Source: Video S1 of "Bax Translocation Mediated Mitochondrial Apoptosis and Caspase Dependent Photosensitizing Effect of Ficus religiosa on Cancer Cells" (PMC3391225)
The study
The authors treat cultured breast cancer cells and non-cancer cells with FAE and test its effects on growth, mitochondria and caspases, partly by live imaging of reporter cell lines.

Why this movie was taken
To follow mitochondria and caspase activity together in the same live cells. MCF-7 cells stably express ECFP-DEVD-EYFP, a FRET sensor: when caspases cut the linker, FRET is lost, ECFP rises and EYFP falls. The cells were also stained with TMRM, a dye whose signal depends on mitochondrial membrane potential. They were given 100 µg/ml FAE, with 20 nM TMRM kept in the medium, and imaged repeatedly on a CARV confocal microscope every 5 min. One panel shows the merge of TMRM, ECFP and EYFP-FRET; the display colours are not stated (probably red for TMRM, green for EYFP-FRET and blue for ECFP). The frames shown have no clock or scale bar. A separate movie shows cells given only DMSO, imaged every 2 min.

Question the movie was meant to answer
Do TMRM signal, sensor signal and the cells themselves change during repeated imaging in FAE, and if so, when and in which cells?

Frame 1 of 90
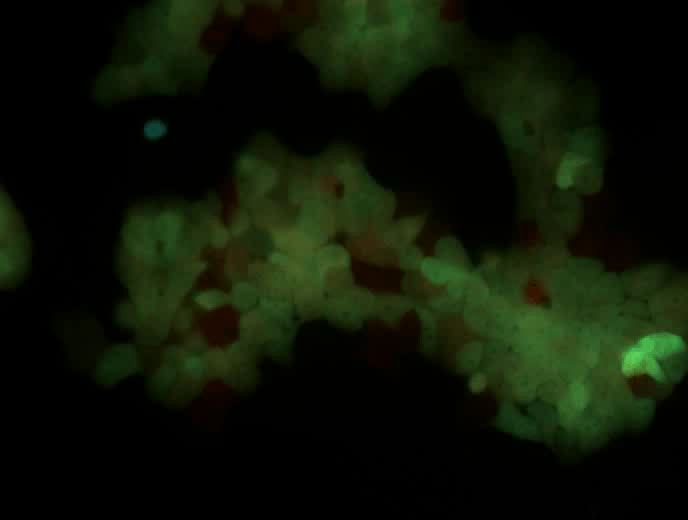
MCF-7 breast cancer cells are growing here as cohesive epithelial islands, and most still hold their caspase sensor intact. Throughout the sheets the EYFP-FRET signal appears to dominate (taking the likely channel assignment), so the DEVD linker still joins ECFP to EYFP. MCF-7 cells lack caspase-3 (PMC2376174), but in other work MCF-7 cells carrying a DEVD FRET sensor lose most of their FRET under staurosporine (PMC3103529), so another protease, perhaps caspase-7, can still cut it. Respiring mitochondria pump protons outward, and the negative matrix this creates draws in cationic TMRM; at 20 nM, depolarisation should let the dye leak out and the signal fall. The experiment asks whether FAE collapses this potential, activates caspases, or both, and in what order within each cell.

The cells are not uniform at the start. A few neighbours carry very strong sensor signal, probably from high expression, while scattered cells show TMRM with almost no sensor; these have probably silenced the transgene, and can report potential but not caspase activity. TMRM is modest and spread through the cell body, whereas many cells in the DMSO movie show bright perinuclear TMRM, so dye may already be leaving mitochondria, or the focal plane may simply differ. One small, rounded, isolated cell already has the ECFP-rich balance expected of cleaved sensor; similar cells appear under DMSO, so it was probably dying before filming. The remaining cells are packed against their neighbours, with no widespread shrinkage or blebbing.

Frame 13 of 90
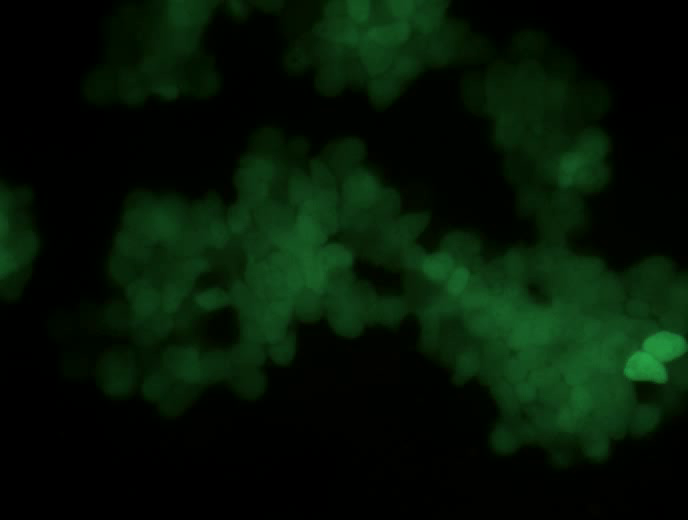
TMRM drains from almost every cell early, while the caspase sensor shows no clear sign of being cut. In sensor-poor cells, where TMRM can be read alone, the signal halves by frame 3 (10 min), falls to a quarter by frame 5 and is almost gone by frame 9; sensor-bearing cells follow the same course. The sensor-poor cells now look like dark gaps, which need not mean they have left. DMSO cells keep nearly all their TMRM through more exposures than this movie contains, so bleaching or light alone is an unlikely cause unless illumination differed, and mitochondria are probably depolarising together under FAE.

The sensor dims locally, but its total signal over the field is unchanged and ECFP does not rise relative to EYFP. The two brightest neighbours keep their summed signal to within about 5% while their projected area grows by about a third between frames 7 and 13, with outlines just as sharp. The sensor is therefore mostly diluted rather than bleached or cleaved, probably because these cells are swelling. Cells also round: island margins become lobed, and the upper bright neighbour becomes oval while its partner keeps one flat side and corner, probably as adhesion weakens. The ECFP-rich isolated cell is gone by the second frame, probably because it floated off.

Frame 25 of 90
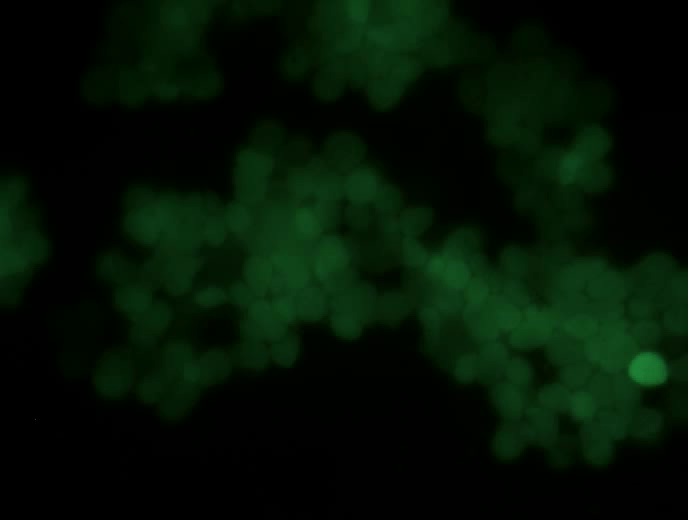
The cells are now losing their grip on one another: the sheets resolve into separate, rounded cells, and dark gaps open in both large islands. Cell-cell and matrix adhesion are probably failing as cortical tension pulls each cell toward a sphere, though some gaps may be cells that lost their sensor rather than their place. DMSO cells stay angular and joined over a comparable period and more exposures, so FAE probably drives this.

The two brightest neighbours keep enlarging to about frame 17, when their projected area is some 40% above that at frame 7 while their summed sensor has fallen only about a tenth. Rounding alone should shrink a flat cell's outline, so water is probably entering, as in oncotic swelling. One of the pair then loses nearly its whole signal between frames 21 and 22, leaving a small faint blob in place. DEVD cleavage should leave ECFP shining, and none appears, so membrane rupture with leakage of the soluble sensor fits better than cleavage; detachment is less likely but not excluded. Its partner stays bright and becomes nearly round.

Elsewhere the sensor fades slowly without a clear ECFP gain, so caspase activation remains undemonstrated, and TMRM does not visibly recover.

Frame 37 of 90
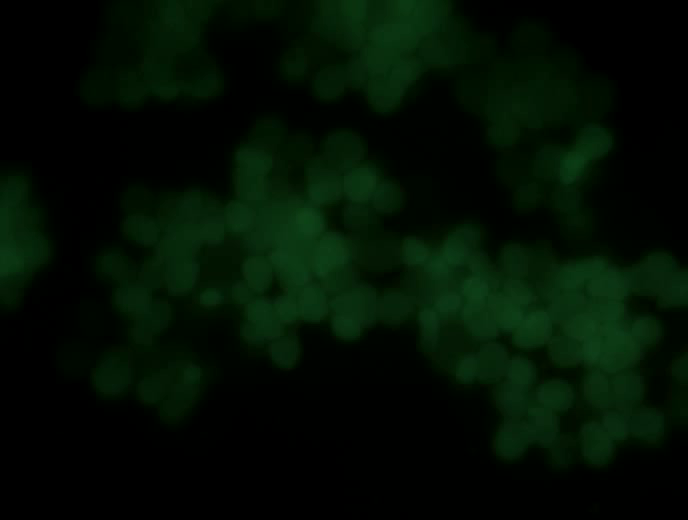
The islands keep coming apart, and individual cells now drop out one by one rather than dying as a sheet. The surviving partner of the two brightest neighbours falls to an intermediate level in place at frame 26 and is gone at 27, five frames after its companion. A moderately bright cell lower in the same island goes dark over frames 31 to 33, and one in the lower left cluster between 34 and 35. No ECFP rise precedes these losses and no ECFP-bright remnant stays. Where signal fades in place over two or three frames, as in the first two, a failing membrane releasing soluble sensor is likelier than detachment. In other work with this kind of probe, loss of the soluble sensor before any ratio change marks primary necrosis (PMC5253725).

The link between the two large islands thins because its cells lose their sensor: a spindle-shaped bridging cell fades over frames 28 to 32, and a bright neighbour drops between 28 and 30. In the central island, one elongated bright cell contracts to a small oval, suggesting shrinkage or retraction.

Elsewhere the sensor fades gradually. DMSO cells show almost no such fading, so bleaching is not a sufficient explanation unless illumination differed; dilution or slow leakage may add to it. TMRM does not visibly recover, and DEVD cleavage remains unshown.

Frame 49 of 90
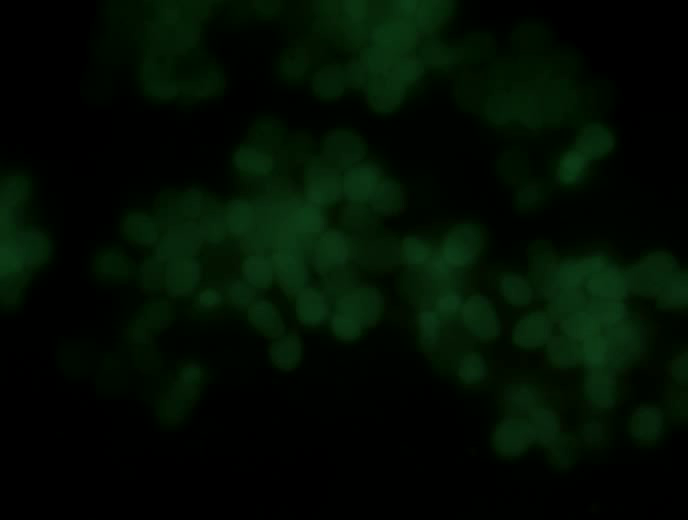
Cell loss now speeds up and breaks the islands apart, as individual cells abruptly lose their sensor while their neighbours keep it. It starts at frame 38, when two cells in the lower left part of the lower right island dim to faint silhouettes and the dim neck joining the upper right island goes dark. In the lower right island, a cell at the inner margin follows between frames 40 and 41, several adjoining cells that bridged the island between 43 and 44, then a round cell below between 46 and 47. The cell at the island's bottom fades in place over frames 44 to 47. Survivors beside the gap stay as isolated ovals and do not spread into it, consistent with failed adhesion and motility. A large cell in the lower left cluster falls to a silhouette at 47, and cells at the edge of the upper left island lose most of their signal by 49.

Such patchy, stepwise loss cannot be bleaching. Dim, cell-sized silhouettes favour membrane rupture and leakage of soluble sensor over detachment there, though an out-of-focus neighbour could look similar. No ECFP rise is visible, so the pattern resembles necrotic lysis more than sensor cleavage, but caspase-independent death is not proven. TMRM remains undetectable.

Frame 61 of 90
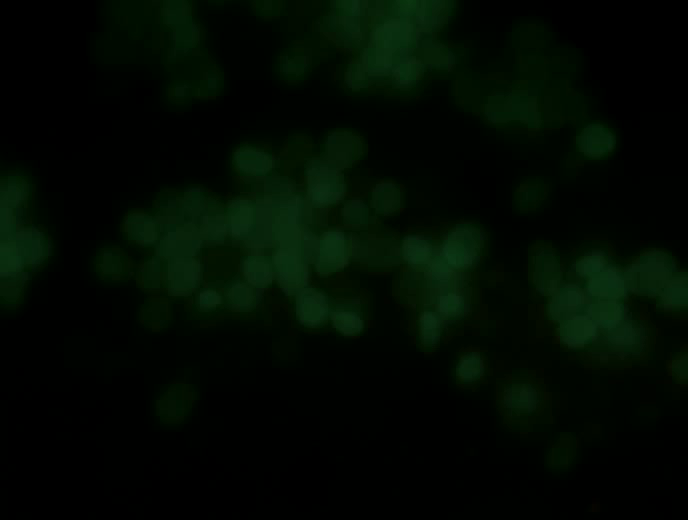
The MCF-7 cells keep dying one by one, each on its own schedule, at island margins and now also inside the central island. At the inner margin of the lower right island, one oval cell dims at frame 50 and is gone by 51, and its neighbour follows between 53 and 55, while a large oval in the small island opposite holds its sensor until 57, then loses it by 59. Most of the cluster below fades out by 57 to 59. In the central island, the brightest core cell fades over frames 48 to 54, and a bright cell in its upper right part loses about half its signal between 52 and 53.

Several cells favour membrane rupture over detachment. The isolated cell below the lower right island fades in place over 50 to 53, and the bottom cell of the central island drops sharply at 57 but leaves a dim silhouette that keeps fading, as expected if soluble sensor leaks from a cell still attached. Sites left without a silhouette could still be detachments.

Survivors in the lower right island now stand out as separate, smooth spheres, so rounding does not itself mean the membrane has failed. No ECFP rise precedes these losses and TMRM stays undetectable, so caspase cleavage remains unshown.

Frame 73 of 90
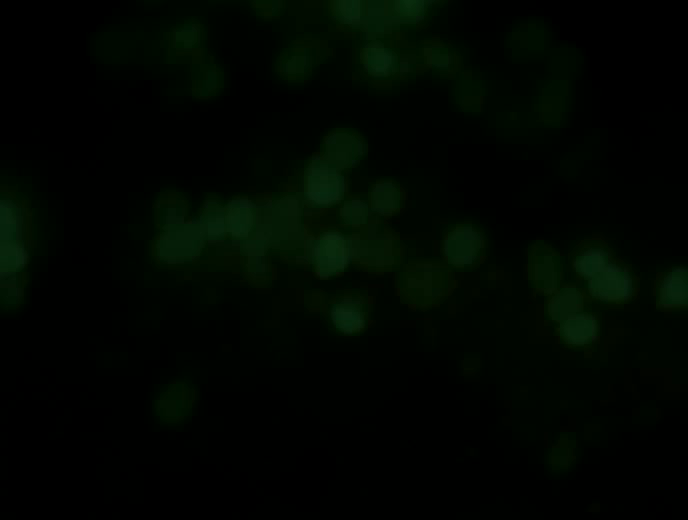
Sensor loss sweeps through whole islands, and the small island between the central and lower right ones is nearly emptied: its lower cells go dark by frame 63 and another by 65, while one large oval persists. In the central island, the upper left cell drops by 67, and an elongated interior cell and one at the lower margin by 69. A round cell nearby holds to 72, then falls by nearly half in one step at 73.

Membranes probably fail over a few frames in some cells. The isolated sphere below the small island dims at 65 and fades to a trace in place by 67, and the lower-margin cell also leaves a faint residue, favouring sensor leakage over detachment. Vanishing without residue could still be detachment.

A large dim disc where the small island stood stays nearly constant from 64 to 73. It is probably a sensor-poor cell unmasked by its neighbours' loss, so not every silhouette marks a ruptured cell.

No ECFP-bright phase appears, so caspase cleavage remains unshown.

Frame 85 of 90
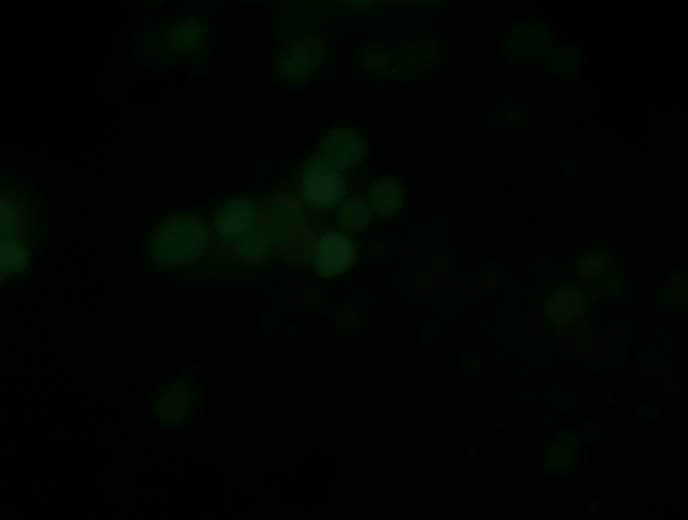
The lower right island collapses, while most MCF-7 cells in the core of the central island keep their sensor, so death is still decided cell by cell. The island's bottom cell drops at frame 74 and leaves a fading silhouette, and the large oval opposite goes dark at 77. One of its upper pair falls over 77 to 79 and leaves a faint remnant, while the outermost cell dims progressively from 75 to 80, both favouring leakage through a failed membrane. The remaining upper cell falls by 85. In the central island, one cell on the left side loses its signal in a single step at 76.

The sphere below the central island stays bright to 79, then halves at 80 and leaves only a trace. Three dim cells that do not all touch, the disc, an elongated cell beside the core and the left oval of the lower right island, hold to 80 and drop together at 81. Their earlier steadiness supports their being intact, weakly expressing cells until then; the shared timing may be chance.

The core survivors change little, arguing against a field-wide optical loss. At equal EYFP brightness the remaining cells are slightly more ECFP-weighted than early ones, but no cell shifts clearly before its loss; unequal bleaching could explain this. Caspase cleavage remains unshown, and TMRM does not visibly recover.

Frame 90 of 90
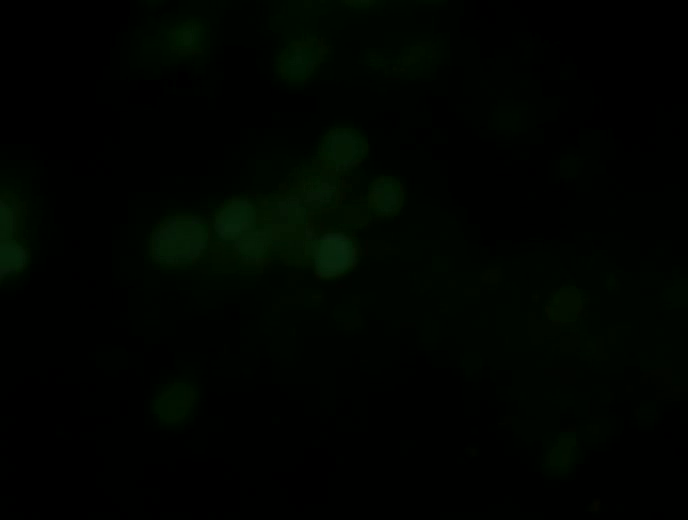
Membrane failure now probably reaches the central island's core, where two touching MCF-7 cells lose their sensor together. The bright cell and its smaller neighbour hold their signal to frame 88, dim at 89 and are nearly gone by 90, leaving only a faint haze at the brighter cell's site. A two-step fall in place favours leakage of soluble sensor over sudden detachment. The paired timing may be coincidence or a shared local stress; adjacent cells, including the bright one below, barely change, so bleaching or focus drift cannot explain it. Toward the lower right, the last of the upper pair fades from a remnant to nothing by 87, while the round cell below it keeps dimming slowly to a faint silhouette.

The movie thus ends with survivors still scattered through the field. TMRM fell early and almost everywhere, whereas sensor loss came later and cell by cell. No ECFP-bright phase links the two, so caspase cleavage remains unshown. DMSO cells filmed for 3.6 h with more exposures keep their TMRM, shape and sensor, so FAE, acting alone or together with the imaging light, is the likely cause.

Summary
MCF-7 cells begin as cohesive islands with largely intact ECFP-DEVD-EYFP sensor and modest, diffuse TMRM, the dye that polarised mitochondria retain. Times assume one frame per 5 min. TMRM halves by frame 3 (10 min) and is nearly absent by frame 13 (1 h) in almost all cells, so mitochondria probably depolarise together. The two brightest cells meanwhile enlarge by about 40% in projected area (frames 7 to 17) with nearly the same total sensor, which suggests swelling. By frame 25 (2 h) cells have rounded and gaps have opened, probably as adhesion weakens.

Abrupt sensor loss begins in a very bright cell between frames 21 and 22 (about 1.7 h). It becomes frequent from frame 38 (3.1 h), breaks the islands apart by frame 49 (4 h) and leaves about 30% of the starting sensor signal at frame 73 (6 h). Many cells fade in place over two or three frames, which favours membrane rupture and sensor leakage; elsewhere detachment is possible. A few cells still hold sensor at frame 90 (7.4 h).

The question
Largely answered. TMRM, sensor and cells all change. TMRM falls first, in sensor-bearing and sensor-poor cells alike (frames 1 to 13). Rounding and gaps follow (clear by 25). Sensor loss is asynchronous, mostly after frame 38; in the large connected islands the deepest cells tend to go later, but margins and interior overlap.

FAE is the likely cause. DMSO cells imaged 108 times over 3.6 h keep about 90% of their TMRM-to-sensor ratio, nearly all their sensor and their angular shape, while a second FAE movie with the same 2 min interval and frame number repeats the TMRM fall, rounding and cell loss. Illumination settings are not given, each condition is one field, and DMSO was not followed to 7.4 h.

This movie does not show caspase activation: ECFP at matched EYFP brightness stays flat to frame 25 and rises only slightly later, and no followed cell passes through an ECFP-bright phase before losing signal. The only clearly ECFP-rich cell is gone by frame 2. Losing soluble sensor before a ratio change marks primary necrosis in other work (PMC5253725). In the second FAE movie, however, ECFP rises relative to EYFP across the field as TMRM falls, and not under DMSO. That could be partial cleavage, EYFP quenching or extract fluorescence, so caspase activity under FAE is not excluded.

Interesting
1. Many cells stay spherical and sensor-filled for hours after TMRM is lost (frames 25 to 73), so depolarisation and rounding precede membrane failure by a long, variable delay. Whether cells could still recover is a guess. Washing out FAE at 2 h, with a membrane-impermeant DNA dye, would test it.

2. The bright pair's enlargement, with conserved sensor and sharp outlines, looks like oncotic swelling before rupture. Confidence is moderate, since few cells can be measured alone and flattening could mimic it. Three-dimensional volume imaging with a membrane marker and osmotic protection would test it.

3. Acetone leaf extracts probably contain chlorophyll derivatives, and pheophorbide is a known photosensitiser that can kill by apoptosis or necrosis (PMC12091846). FAE plus imaging light could therefore act together, which DMSO with light does not exclude. This is a guess; FAE in the dark, with end-point viability, would test it.

4. Touching cells sometimes fail close together: the two brightest neighbours (frames 21 to 27), bridging cells (43 to 44) and a core pair (88 to 90). Confidence is low, since chance clustering is likely. Spatial statistics on tracked death times, then sparse versus dense cultures, would test this.

